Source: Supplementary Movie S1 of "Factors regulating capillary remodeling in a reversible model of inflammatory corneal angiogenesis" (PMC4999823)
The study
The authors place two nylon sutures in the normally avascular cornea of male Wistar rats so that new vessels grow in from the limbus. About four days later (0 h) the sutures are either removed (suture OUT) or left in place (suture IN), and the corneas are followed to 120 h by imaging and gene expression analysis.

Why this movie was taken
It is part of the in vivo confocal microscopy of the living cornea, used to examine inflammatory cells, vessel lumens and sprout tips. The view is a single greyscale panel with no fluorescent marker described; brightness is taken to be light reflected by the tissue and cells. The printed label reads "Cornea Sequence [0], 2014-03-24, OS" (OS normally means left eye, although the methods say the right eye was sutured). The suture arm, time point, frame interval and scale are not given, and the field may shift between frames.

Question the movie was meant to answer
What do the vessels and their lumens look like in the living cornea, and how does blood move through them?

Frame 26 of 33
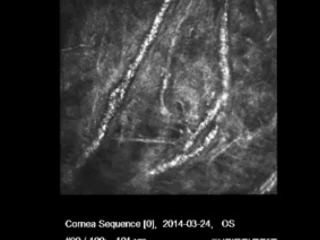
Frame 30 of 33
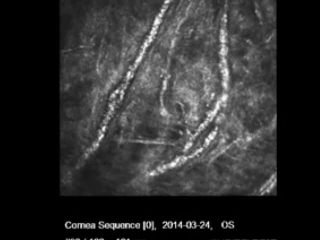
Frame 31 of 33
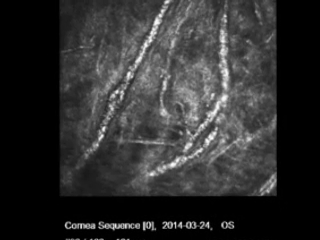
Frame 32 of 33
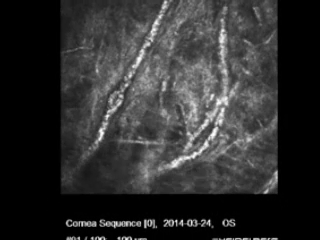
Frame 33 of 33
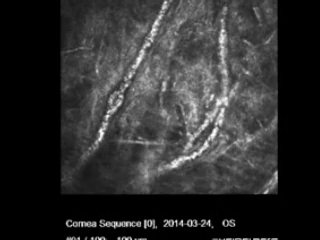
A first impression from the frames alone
Possible nascent bridge between the central vessel's end and the inner branch. Seen: in the last two scans the forked process on the inner branch sits at the foot of a thin strand. The strand runs up toward the dark round spaces, which now look more like a hook or curved dark channel. The bright end of the central vessel lies on the other side of those spaces. In the four earlier scans only parts of this path are visible. Known: blind sprouts become perfused by joining a neighbouring vessel, and an early bridge can be too narrow for blood cells. Inference: the fork, strand, dark spaces and central vessel end may be one thin, mostly cell-free link, revealed by a small focal change rather than formed during the movie. If so, the central vessel may be neither blind nor regressing but close to joining its neighbour. A nerve, a stromal fibre or a dendritic-shaped cell could lie along the same line.

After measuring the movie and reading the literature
Hook and fork seen; vessel bridge not shown
In two of six scans of one rat cornea, a hooked line and a small fork beside a capillary come into sharper view as the imaging plane shifts, but the line between them is no clearer than chance and nothing can be traced to the neighbouring vessel's end, so a bridge is not shown.

The reader proposed that a thin strand joins the bright end of a central vessel to a neighbouring branch, as a bridge about to carry blood.

What speaks against it comes first. When random places are searched as freely as this one, the bright strand is no clearer than chance in any of the three scans tested. Its middle is an edge between a bright patch and a dark band, not a line. Between the hook and the central vessel end I found neither a bright line nor a dark channel. That last negative is weak: a line added across the gap had to be brighter than the hook itself before the test noticed it. So the bridge is neither shown nor excluded.

The movie is six still scans of one field, each held for several frames; the finding rests on two of them. There, some things are real. The fork on the inner branch is nearly absent in four scans and bright in the last two, and the hook, faintly present from the start, sharpens with it. A dark band beside them also deepens, though it is only marginal in the stricter test.

The reader's view that this is a changed view and not growth is the best-supported part. From scan four to six the central vessel and right trunk dim, a new segment at upper right and the fork brighten, and the left vessel holds. The cropped labels suggest consecutive scans, but this is tentative. A shift in depth or tilt is inferred; local correlations do not show a uniform one.

What the structure is remains untested. I favour a small side structure without blood cells, a sprout or a pruned remnant, at about 45%, with chance alignment close behind at 35%. Nothing here shows that the central vessel is about to join its neighbour, nor whether it is blind or regressing.

All seven figures of the source were viewed; none marks this site, and supplementary files were unavailable. The paper reports non-perfused pruned tips. The nearest opened paper describes string-like empty sleeves touching flowing vessels, and sprouts joining neighbours were followed in labelled mouse corneas. Either outcome would be a known event.

A fine depth stack with a plasma tracer, then CD31 and collagen IV staining, would decide: a continuous CD31 tube supports a bridge, collagen IV alone a remnant.

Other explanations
1. Chance alignment of separate items (bright cell or process on the branch, dark spaces, patch edge), about 35%. For: bright strand no better than random paths (p 0.66/0.39); middle only an edge. Against: coordinated sharpening; dark band marginal (p 0.038/0.050).
2. Nascent bridge joining central vessel end and inner branch, about 8%. For: the hook top is 15.6 px from the end (about 29 um if the frame is the usual 400 um field), and the test could not exclude a link as faint as the hook. Against: no bright or dark continuation found; end and middle of the central vessel dim as the fork brightens, suggesting different focus.
3. Nerve, stromal fibre or dendritic-shaped cell, about 11%. For: thin, fibres nearby. Against: hooked course and adjacent dark band differ from the straight fibre; no marker.
4. Growth during the movie, about 1%. Against: scans look consecutive (label tentative), earlier traces, view change elsewhere.
Sprout versus remnant within the leading reading: undecided. Empty sleeves can be string-like and touch flowing vessels (PMC6863948).

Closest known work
Nearest: PMC6863948 (passages opened): murine version from the same group, same HRT3-RCM method; non-perfused empty basement membrane sleeves, some string-like, touch flowing vessels and do not re-perfuse. Same: thin cell-free strand near a perfused vessel. Differs: followed over days, stained.
PMC6045577 (passages opened): sutured mouse cornea with endothelial reporters; sprouts extend, connect to adjacent vessels and become perfused over days; pruning too. Same: the proposed process. Differs: labelled, joining seen.
PMC5878196 (passages opened) and PMC5878206: same rat model; no bridge in passages returned.
PMC4999823 (source, opened): pruned non-perfused tips.
Peebo 2011 papers: seen only in reference lists, not read.
Left as new: at most one unmarked, unproven site.

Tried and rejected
First strand test on hand-drawn paths (whole strand p 0.038/0.037) is withdrawn as evidence for one continuous line: it ignores selection, and the fair test gives p 0.66/0.39. Least-cost bright path (scan 6 at the 14th percentile) was also weak. The claim that the gap is empty was narrowed after the added-line test. Local correlation did not show a uniform focal shift. Depth labels were too cropped; no frame interval, so no growth rate.

